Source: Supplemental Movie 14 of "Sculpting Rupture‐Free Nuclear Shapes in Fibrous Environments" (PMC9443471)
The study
The authors grow cells, mainly C2C12 mouse myoblasts, on suspended fibronectin-coated polymer fibers of controlled diameter and spacing, and ask how the fibers and the cell's own forces affect the shape and integrity of the nucleus.

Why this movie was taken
It is a comparison away from fibers, under physical confinement. C2C12 cells expressing NLS-mCherry (red) were seeded in a PDMS microfluidic device with channels 10 µm wide and 3 µm high. The cells were seeded in serum-free medium and the top wells held medium with 10% serum, giving a gradient for migration. NLS-mCherry is a nuclear-targeted reporter; its distribution between nucleus and cytoplasm is used to judge whether the nuclear envelope is intact. No drug or knockdown is stated. The on-screen label reads "NSL mCherry", presumably NLS. Single red-channel view, Nikon A1 confocal, one image every 5 min; the printed clock runs 00:00 to 06:00, read as hours:minutes. The white bar is a scale bar of unstated length.

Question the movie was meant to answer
How do the nucleus and the NLS-mCherry signal behave over time in cells in a confining channel?

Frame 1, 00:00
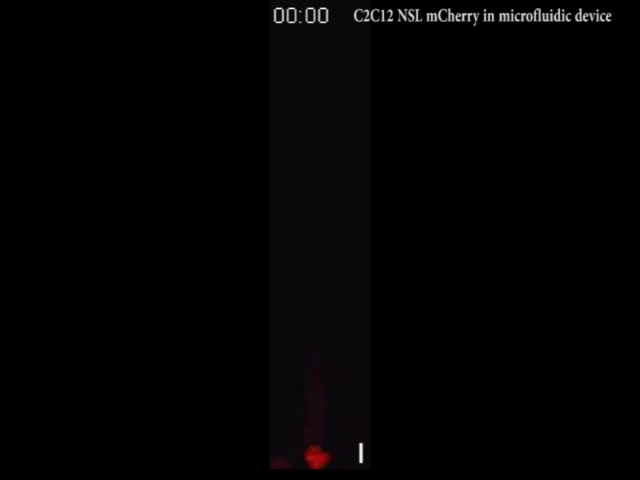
A C2C12 myoblast is entering a confining channel with its cytoplasm ahead of its nucleus. In such a cell, actin-driven protrusion and actomyosin contraction advance the body, here biased by a serum gradient, while the nucleus, stiffened by lamina and chromatin, is the hardest part to fit under a 3 µm roof. NLS-mCherry reports on the envelope: importins carry it through nuclear pores and keep it concentrated inside. If the envelope tears, the reporter should spill into the cytoplasm, then be re-imported once the membrane is resealed. The experiment asks whether squeezing the nucleus causes such a leak.

At the start, most of the reporter sits in one compact, bright nucleus, so import is working and the envelope is at least largely intact. A faint, straight column of signal extends several nuclear lengths ahead, probably the cell's leading cytoplasm moulded by the channel walls. That dim pool could be the normal cytoplasmic fraction of the reporter or residue from an earlier leak; one frame cannot separate these. The nucleus looks lobed and slightly wider than the column, so it is probably at the entrance and already being deformed, although the walls are not visible. A dimmer signal beside it probably belongs to a second cell.

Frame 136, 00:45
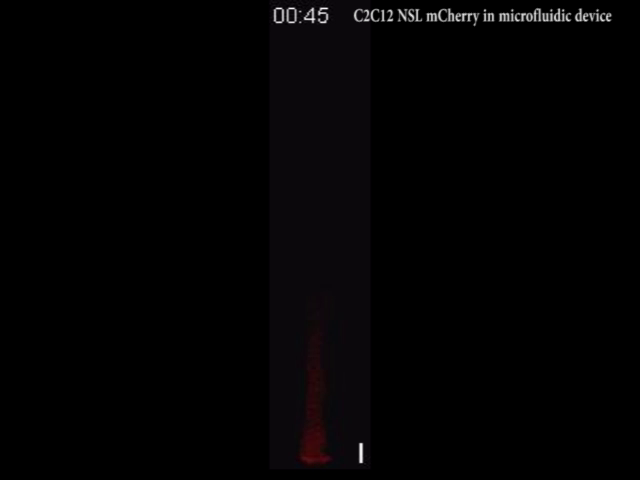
The nuclear envelope most likely ruptures here, between 00:40 and 00:45, as the nucleus is forced into the channel. For the first 40 minutes the nucleus keeps nearly all its reporter while a rounded lobe pushes ahead of a broader rear, as if the front were squeezing in while the rest is held at the mouth. Then, within one 5-minute step, the nucleus loses about a third of its signal and the cytoplasm ahead roughly doubles in brightness, leaving only a dim front lobe and a thin, brighter band behind. Flattening under the low roof would also dim a nucleus, but neither it nor bleaching would fill the cytoplasm; mitotic envelope breakdown could, but nothing here looks like rounding or condensed chromosomes.

Probably actomyosin force and the low roof raised nuclear pressure until membrane bulged and tore at a weak spot in the lamina; the tear itself is not resolved. The leading tip had already reached forward at 00:40, while the cytoplasm was still dim, so a burst of protrusion just precedes the leak. The earlier faint pool now looks like a pre-rupture baseline, though a previous leak remains possible.

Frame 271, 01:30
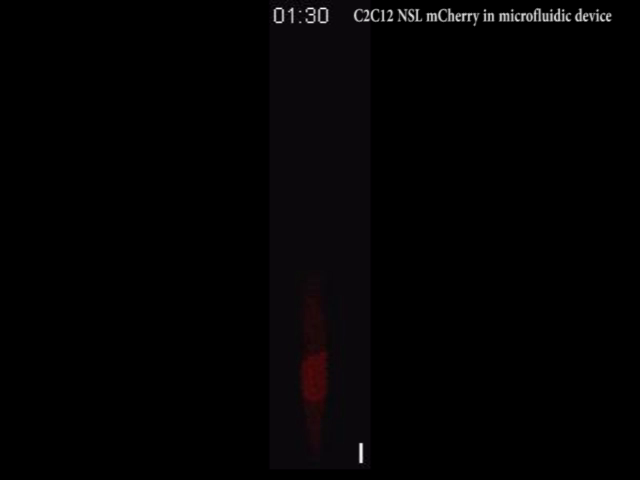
The nuclear envelope appears to regain its barrier as the nucleus passes into the channel, so the leak was probably transient. At 00:50 a block-shaped nucleus is only about twice as bright as its cytoplasm. By 01:00 it is a sharply bounded oval and the cytoplasm ahead has dimmed, the opposite shifts expected if importins are recapturing escaped NLS-mCherry, and the ratio climbs to nearly four by about 01:10. In other confined cells, ESCRT-III and new ER membrane close such holes; neither is labelled here. Recovery within about half an hour suggests prompt closure, though the nucleus settling into focus may account for part of the rise.

Between 00:50 and 01:30 the nucleus advances by about its own length, while the leading tip ends roughly where it started: it draws back or fades by 01:00, then reaches forward again. A tapered tail emerges behind. The cell is thus probably repositioning its nucleus toward its front by actomyosin pull or push. A blunt point at one front corner, seen from about 01:10, keeps its reporter: local deformation or a small bleb, with no second clear leak evident.

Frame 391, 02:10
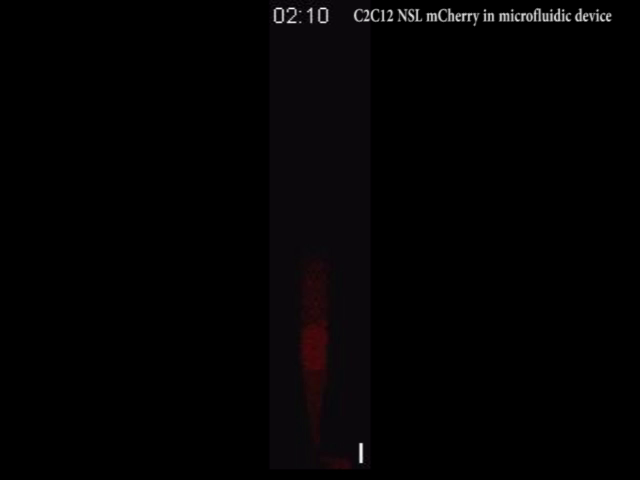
The envelope probably ruptures a second time between 02:05 and 02:10, most likely at or near the small bleb on the nucleus's front corner. The bleb persists as the nucleus moves forward, varies in prominence, and by 02:00 to 02:05 is a distinct knob still holding NLS-mCherry. By 02:10 the knob has faded to a faint stub, the nucleus has dimmed, and the cytoplasm ahead and behind has brightened, halving the nucleus-to-cytoplasm ratio. These opposite shifts point to escaping reporter rather than bleaching or a simple focus change. Enough stays nuclear to suggest a smaller or only just begun leak than at 00:45.

In other confined cells, chromatin or nucleoplasm herniates through lamina gaps and the unsupported membrane bursts. Here, the site may be a weak spot left by the first tear, though that is a guess. The nucleus advances about 0.7 of its length in 40 minutes, so sustained squeezing, not just entry, may reopen it. Another labelled cell appears behind the tail.

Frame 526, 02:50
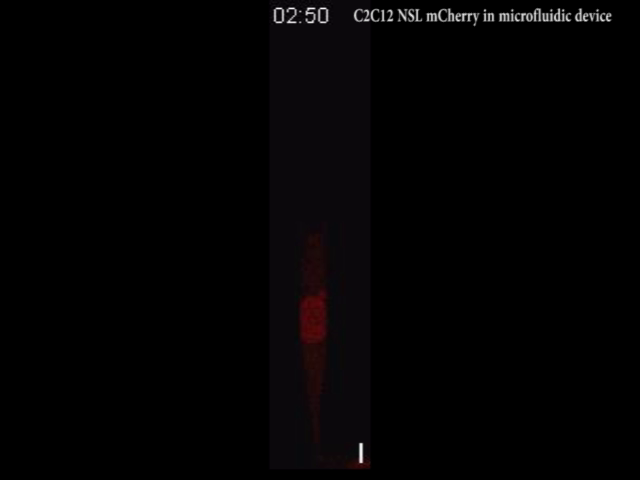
The nuclear envelope appears to reseal, rupture a third time and begin recovering again, so confinement is probably driving repeated cycles of leak and repair. From 02:15 to 02:30 the nucleus regains NLS-mCherry while the cytoplasm dims, which means the 02:10 leak was brief rather than just beginning. The corner bleb refills and by 02:30 is again a distinct knob. Between 02:35 and 02:40 the knob fades to a dim stub, the nucleus drops from over four times to about twice the level of its cytoplasm, and the cytoplasm brightens ahead and behind; by 02:50 the nucleus is clearly brighter again and a small knob has returned.

The bleb's fading with two successive leaks strengthens the case for it as the rupture site. Repair probably closes the membrane without restoring the lamina beneath, so pressure can inflate the same spot again, though neither is labelled. In mouse fibroblasts, one bleb likewise ruptures repeatedly (PMC13761373).

The nucleus and leading tip both advance about 0.6 of a nuclear length, while the tail stretches: leakage does not stop migration.

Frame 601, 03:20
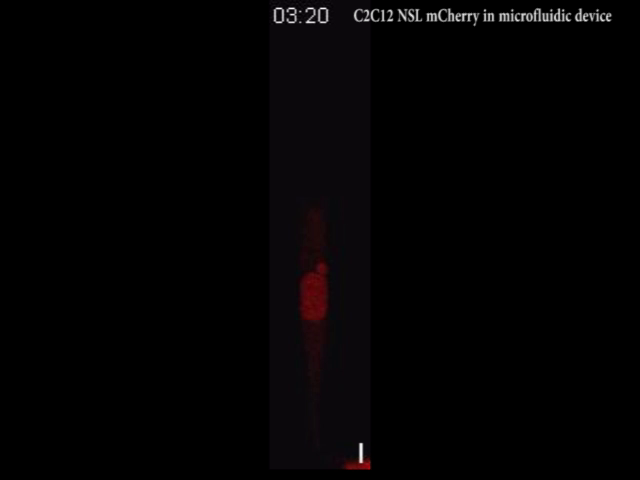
The nuclear envelope holds its barrier throughout this interval, so the third leak has been repaired and the cell is again concentrating NLS-mCherry by import. The nucleus brightens gradually while the cytoplasm ahead and behind dims, opposite shifts that argue against a simple focus change. The nucleus gains more reporter than the cytoplasm loses, so newly made NLS-mCherry probably adds to what is recaptured, though a slow focus gain is possible. No fourth leak appears in the 40 minutes since the last one.

The corner bleb meanwhile regrows, from a small stub at 02:50 to a round knob on a narrow neck by 03:20, about a third of the nucleus's width. Since it holds the reporter, its membrane must be largely sealed. Nuclear pressure under the low roof probably pushes nucleoplasm, perhaps with chromatin, through a persistent lamina gap; only a lamin or DNA label could show this. Regrowth at the same corner supports a lasting weak spot, but the bleb can evidently enlarge without bursting at once.

Nucleus and leading tip advance together by about half a nuclear length, and the tail thins, suggesting coordinated migration of the whole cell.

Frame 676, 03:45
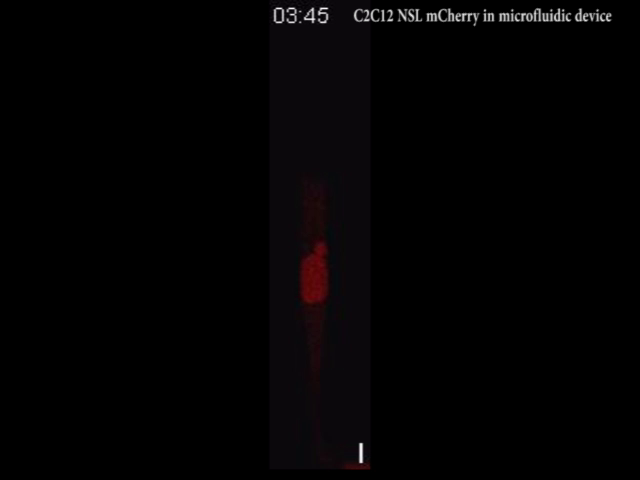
The nuclear envelope keeps its barrier for another 25 minutes, making this the longest leak-free stretch since the second rupture: about 65 minutes have passed since the third. The nucleus stays bright while the cytoplasm on both sides remains faint, so NLS-mCherry import still exceeds any loss.

The corner bleb keeps its reporter and goes on enlarging slowly, by roughly half in outline over the interval. Nuclear pressure is therefore probably still pushing nucleoplasm through the gap, while the membrane, and perhaps chromatin or repaired lamina within it, resists bursting. By 03:45 the nuclear front slopes into a broader neck, which exaggerates the apparent growth. This may be nucleoplasm shifting toward the bleb or a small rotation, and one frame cannot decide. Bleb presence alone therefore does not predict immediate rupture.

The nucleus advances about 0.4 of its length and the leading tip slightly more, while the tail thins into a strand that bends at its far end. The rear is probably still adherent there, stretching as protrusion and contraction carry the body forward.

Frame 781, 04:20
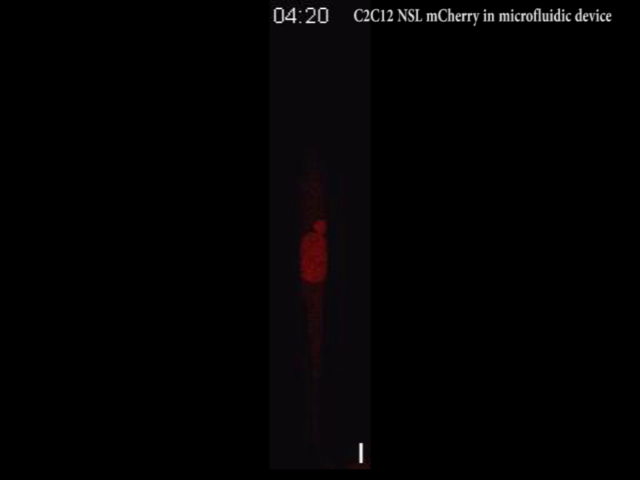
The nuclear envelope probably leaks a fourth time, mildly and briefly, between 04:00 and 04:05, about 85 minutes after the third rupture. Within one 5-minute step the nucleus loses about a fifth of its NLS-mCherry, the corner bleb loses about half of its own, and the cytoplasm brightens by about a third both ahead and behind. Most of the lost signal reappears there, which argues against a shift in focus. Unlike in the earlier ruptures, the bleb dims but never collapses. By 04:20 nucleus and bleb have refilled and the cytoplasm has dimmed, so the hole was probably small and quickly closed, with importins recapturing the reporter.

Before the leak the bleb had rounded up on a neck that narrowed again soon after 03:45, so the broad neck then was probably a passing change of shape or angle. The membrane over the presumed lamina gap thus bears the load for over an hour, then gives way in part.

The nucleus creeps forward steadily, by about 0.4 of its length, right through the leak. The leading tip is too faint to time closely, but it advances less than the nucleus, and mostly late. Protrusion is therefore probably intermittent, with actomyosin forces still moving the nucleus.

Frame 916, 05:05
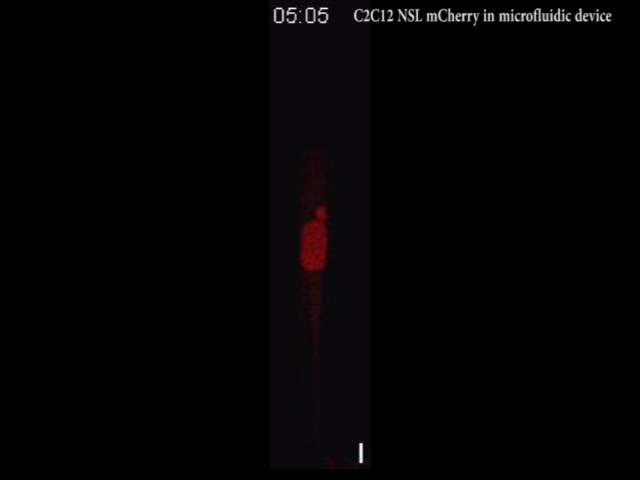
The nuclear envelope probably leaks a fifth time, again briefly and mildly, between 04:20 and 04:25, only about 20 minutes after the fourth. The nucleus dims by about a fifth, the corner bleb shrinks and loses about half its reporter, and the cytoplasm brightens ahead and behind, repeating the previous leak at almost the same size. By 04:30 the bleb is refilling. By 04:40 NLS-mCherry is again concentrated in the nucleus, which then grows brighter than at any time since it entered the channel, and it remains so through 05:05 as the cytoplasm dims. Recovery within about 15 minutes suggests a small hole that closed quickly, with import then recapturing the reporter. The patch over the fourth leak may have been weak when it failed again, and the bleb's membrane still seems to be the weak point.

The nucleus advances about a third of its length by 04:40, then stalls. The faint leading edge extends until about 04:50 and then seems to draw back, while the tail strand stays stretched. Weakened protrusion against a still-attached rear could explain the stall, but adhesions and actin are unlabelled.

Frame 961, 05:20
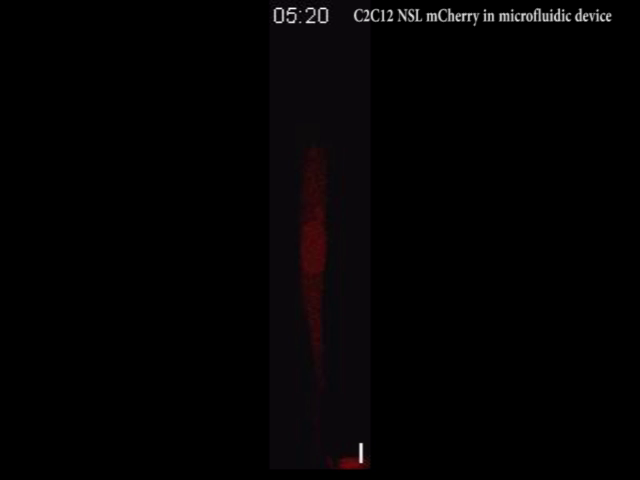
The nuclear envelope most likely ruptures a sixth time, abruptly, between 05:15 and 05:20, about 55 minutes after the milder fifth leak. Through 05:15 the nucleus holds its NLS-mCherry, and the corner bleb swells and rounds up on a narrow neck until it is at least as bright as the main body. That would fit a herniation poor in DNA, as blebs are in other cells (PMC11883270), leaving more room for reporter. Within the next 5 minutes the bleb all but disappears, the nucleus loses about a third of its signal and drops from six times to about twice the level of its cytoplasm, and the cytoplasm doubles in brightness up to the leading edge and down the tail. Most of the lost reporter reappears there, which argues against a general loss of focus or illumination. Another cell behind is brightening as well.

The bleb's loss with yet another leak again points to it as the failure site, probably thin membrane over a lamina gap that was never properly rebuilt.

The nucleus has not advanced since 05:05 and the leading edge barely moves, so rupture does not need forward passage. Steady compression under the low roof, perhaps with actomyosin tension, is probably enough. Resealing is not yet visible.

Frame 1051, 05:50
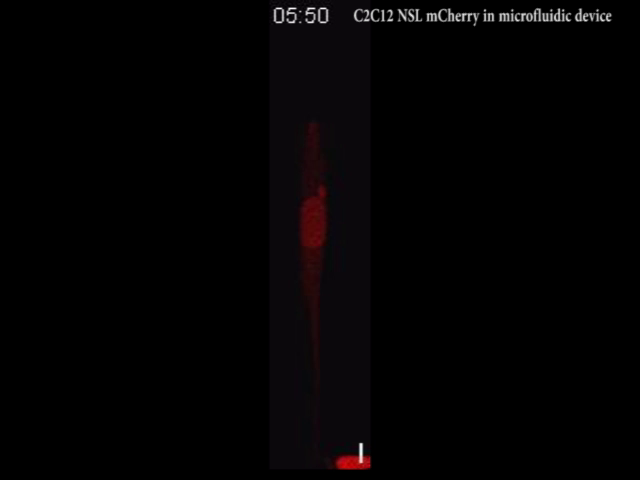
The nuclear envelope regains its barrier after the sixth rupture, and probably leaks a seventh time, briefly, on the way. NLS-mCherry stays only modestly enriched in the nucleus through 05:30, so the hole may have remained open for about 10 minutes or import was slow to catch up. By 05:35 the nucleus is brighter, the cytoplasm dimmer and a small corner bleb has refilled. At 05:40 the bleb fades, the nucleus loses about a fifth of its signal and the cytoplasm brightens again, taking up most of the loss. This reversal is seen at one time point, so a focus shift is possible, but it matches the earlier mild leaks in size. By 05:50 the nucleus and a rounded bleb on a narrow neck hold the reporter well, which suggests membrane resealing over a persistent lamina gap.

The stall also ends: nucleus and leading tip each advance about half a nuclear length, mostly after 05:25, as the front narrows and the tail thins. Protrusion and contraction have probably re-engaged, and the cell keeps migrating despite repeated envelope failure.

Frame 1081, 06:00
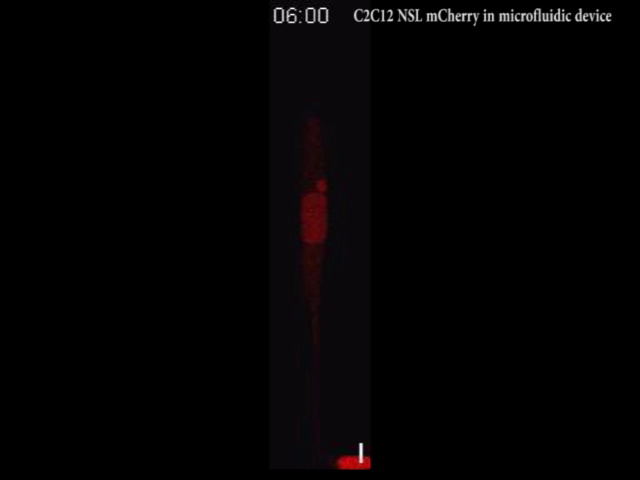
The nuclear envelope ends the movie with its barrier working, about 20 minutes after the probable seventh leak. NLS-mCherry stays concentrated in the nucleus while the cytoplasm ahead and behind dims slightly further, consistent with importins still recovering escaped reporter through a largely sealed membrane. The corner bleb is tapered at 05:55 and by 06:00 is a round knob on a neck too thin to resolve clearly. It is probably refilling under nuclear pressure through the same lamina gap. A pinched-off fragment cannot be excluded, but earlier refilling after each leak favours continuity with the nucleus.

Nucleus and leading tip creep forward by only about a tenth of a nuclear length, with the tail still stretched behind.

Over six hours, this one cell shows four clear ruptures and three milder probable ones. Its membrane repair is therefore quick but not lasting: confinement probably keeps reopening what is likely one weak site, and the cell survives and migrates throughout.

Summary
In a C2C12 myoblast crawling through a 3 µm-high channel, protrusion and probably actomyosin force move a compressed nucleus forward. Importins concentrate NLS-mCherry in that nucleus, and envelope tears release it. The first leak comes between 00:40 and 00:45, as the nucleus is squeezed in, and the barrier returns from about 01:00. A bleb then forms at one front corner. Clear ruptures follow at about 02:10, 02:40 and 05:20, with milder probable leaks at 04:05, 04:25 and 05:40. From 02:10 onward, each leak coincides with loss or fading of the bleb, which later refills. This fits rapid membrane resealing over a lasting lamina gap, although neither lamina nor repair machinery is labelled. The bleb persists and enlarges for 85 minutes, from 02:40 to just before 04:05, without bursting. Over six hours the nucleus moves roughly five of its own lengths, stalling from about 04:40 to 05:25, while the tail stretches into a strand. Total reporter signal in the cell roughly doubles after entry, so new synthesis, or a slow gain in focus, adds to re-import. At 06:00 the barrier is working, but the cytoplasm still holds more reporter than at 05:05.

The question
The movie answers this clearly for one cell and only partly in general. Under confinement, the nucleus becomes a blunt-ended block with a corner bleb, and NLS-mCherry repeatedly escapes and returns. The best evidence is the bright nucleus and faint cytoplasm at 00:00, 03:45 and 05:05, against the dim nucleus and bright cytoplasm at 00:45, 02:10, 02:40 and 05:20. Opposite shifts in the two compartments argue against bleaching or focus drift alone; at 05:20 nearly all the signal lost from the nucleus reappears in the cytoplasm. The 04:05, 04:25 and 05:40 events, in which the nucleus loses only about a fifth of its signal or less, are less certain. The movie cannot show that confinement is the cause, because it has no unconfined control, and it does not resolve the tears. Other labelled cells are seen too incompletely to judge.

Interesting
1. The front-corner bleb fades with each leak from 02:10 and regrows at the same place. This could mean that membrane repair outpaces lamina repair. I am fairly confident that the site recurs, as single blebs rupture repeatedly in mouse fibroblasts too (PMC13761373), but less so about the cause. Lamin A/C and lamin B1 imaging with a DNA label, plus lamin A overexpression, would test it.

2. Leaks after entry come in three close pairs, 02:10 then 02:40, 04:05 then 04:25, and 05:20 then 05:40, with 20 to 30 minutes within a pair and 55 to 85 minutes between pairs. Freshly sealed membrane may be especially weak. Confidence is low to moderate, given one cell, seven events and three uncertain ones. Rupture intervals from many cells, with labelled CHMP4B or BAF and ESCRT-III depletion, would show whether there is a vulnerable period.

3. Migration stalls before the 05:20 rupture, while the bleb swells, and resumes after about 05:25. Contractile tension might build during the stall and burst the bleb, or rupture might relieve nuclear pressure or trigger signalling that restarts movement. Coincidence is also plausible, since the other leaks came while the nucleus was moving, so confidence is low. Myosin and calcium reporters, myosin inhibition and laser-induced rupture could separate these possibilities.

